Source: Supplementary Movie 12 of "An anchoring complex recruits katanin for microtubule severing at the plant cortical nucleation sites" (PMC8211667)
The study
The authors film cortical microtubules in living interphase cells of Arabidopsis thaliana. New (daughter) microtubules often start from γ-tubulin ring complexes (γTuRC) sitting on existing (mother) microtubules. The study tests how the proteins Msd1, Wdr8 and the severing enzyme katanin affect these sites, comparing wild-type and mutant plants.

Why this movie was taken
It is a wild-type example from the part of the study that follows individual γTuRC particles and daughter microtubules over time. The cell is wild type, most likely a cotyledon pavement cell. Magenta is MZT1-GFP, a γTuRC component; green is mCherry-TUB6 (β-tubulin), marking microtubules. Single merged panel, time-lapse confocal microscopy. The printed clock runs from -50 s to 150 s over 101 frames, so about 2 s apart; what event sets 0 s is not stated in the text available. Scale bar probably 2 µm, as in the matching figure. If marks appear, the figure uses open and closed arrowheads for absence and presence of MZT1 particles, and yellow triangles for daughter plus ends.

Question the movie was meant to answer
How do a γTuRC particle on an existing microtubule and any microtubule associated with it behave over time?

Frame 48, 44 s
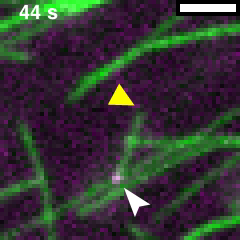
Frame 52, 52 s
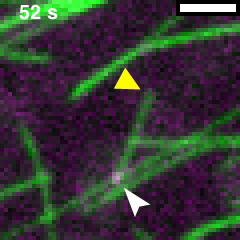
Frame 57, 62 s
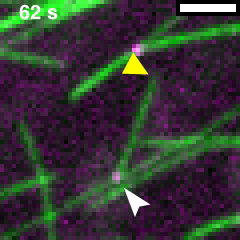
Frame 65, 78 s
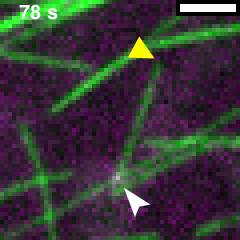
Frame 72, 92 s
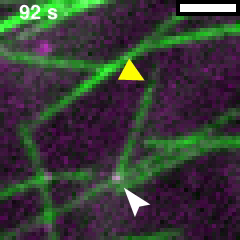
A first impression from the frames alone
A strand of the mother bundle recedes into the docking site before the γTuRC is lost. The notes say the mother bundle persisted. The contact sheets suggest that one strand did not. Its blunt end sits well behind the MZT1 base until about 36-40 s. It then retreats along the bundle through 52, 64 and 74 s, and lies at or just past the base by about 80-102 s. MZT1 dims from about 72 s and is lost at 102 s. If the complex was docked on this strand, the lattice beneath it disappeared. That would be a third explanation for release, besides loss of the daughter and collision with the incoming microtubule. The slow, steady retreat looks more like minus-end loss or a slow free end than catastrophe. Which strand carried the complex is inference.

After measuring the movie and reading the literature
Receding bundle strand is not the docking strand
In this one event, a filament in the bundle beneath a microtubule-nucleating particle shortens towards it, but the particle sits on a neighbouring filament that stays, and it leaves only once its own new microtubule has shrunk away.

The first reader saw something real. In this one event the mother bundle under the tracked γTuRC is two resolvable strands, and the lower one loses its tail. Its end stays about 2 µm behind the base until roughly frame 40, retreats at 1-2 µm/min through frames 41-65, then nearly stalls 0.2-0.36 µm short of the particle. Tubulin behind the base falls to zero on that strand and persists on the other. To say that the whole bundle persisted is incomplete.

The inference does not survive. MZT1 lies nearer the upper strand in 50 of 50 frames, at -1.3 to -1.9 px across the bundle, against +1.7 to +1.95 for the receding strand. Channel offset, from another MZT1 spot, is about 0.3 px, or 0.8 px in a contaminated estimate. This meets the reader's own refutation test.

Timing agrees. The daughter catastrophes at frame 73 and has gone by frame 76 (100 s); MZT1 falls over frames 76-79. At loss the receding end has not reached the particle at any of three thresholds, and at half height passes it about 16 s later.

Some measurements do not help this reading. MZT1 dims by about 25% during the recession, and Movie 11's particle does not dim comparably; the dimming starts with the end over a micrometre away, but its cause is unknown. A brighter stretch on the lower strand suggests overlapping polymer. An incoming microtubule touches the base as MZT1 fades; its contribution cannot be separated, though the daughter's collapse came first.

That the receding end is a minus end is inference: it is slow, and the strand's far end shrinks then regrows like a plus end. Slow minus-end shortening is established and restated in the peer-review file.

Loss on passage of a mother end appears in 0 of 4 other movies. In Movie 23 (one wdr8 ktn1 event), a mother polymer clears the site between frames 15 and 24; signal to the left halves (129 to 62) and MZT1 remains until about 110-120 s. At least there, losing one polymer of a bundle did not eject the complex. Movies 11, 21 and 22 show no clear case by eye.

The source presents this movie as complete daughter shrinkage (Fig. 2e) and notes mother depolymerisation as an exception in katanin mutants. Fig. 4 and Supplementary Fig. 6 show other events. The result is ordinary: a shortening neighbour beside a correctly classified event. What causes the release was not tested, and one event cannot carry a wider claim.

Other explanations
(a) Loss of lattice under the complex (first reader): about 3%. For: similar timing, end close to base, concurrent dimming. Against: wrong strand in 50 of 50 frames, end not arrived at any of three thresholds; in Movie 23 MZT1 survives loss of a mother polymer. (b) Collision with the incoming horizontal microtubule: about 5%. For: contact at f76-78 coincides with loss. Against: the daughter's catastrophe (f73) came first and suffices. Not separable further with one event. (c) Katanin release: about 1%; the daughter shrinks from its tip and no released daughter is seen. (d) Artefact (drift, focus, channel shift): about 1%; base and upper strand stay put, channel error 0.3 px (0.8 px in a contaminated estimate).

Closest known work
Nearest: PMC8211667 (source, opened). Same: this event, classed as daughter shrinkage; slow minus-end shortening of free cortical microtubules; mother depolymerisation named as ending attachment in ktn1. Differs: the neighbouring strand is not described. PMC10095862 (review, passages opened): daughter release and SPIRAL2 suppression of minus-end depolymerisation; nothing on neighbour strands. PMC10756542: search opening only. PMC10980349: could not be opened. Shaw 2003 and Nakamura 2010 known here only as cited. Left as new: nothing beyond one undescribed bystander strand in one published movie.

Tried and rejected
First MZT1 localisation locked onto the white arrowhead, discarded; redone above it and again in a wider window with the arrowhead masked. End positions for f1-6 and after f86 discarded (crossing and incoming microtubules). At the 70% threshold the f85 value (3.5) jumps and is not used. MZT1 dimming as a sign of lattice loss rejected: it begins too early, and upper-strand tubulin at s -12 to -8 also falls about 20%. Movie 11 MZT1 does not dim (1,000-1,170 until about f74), which counts against a general bleaching explanation, though that display may be near saturation; the dimming here stays unexplained. Movie 11 mother-intensity scan gave values too low to be on the mother; not used.

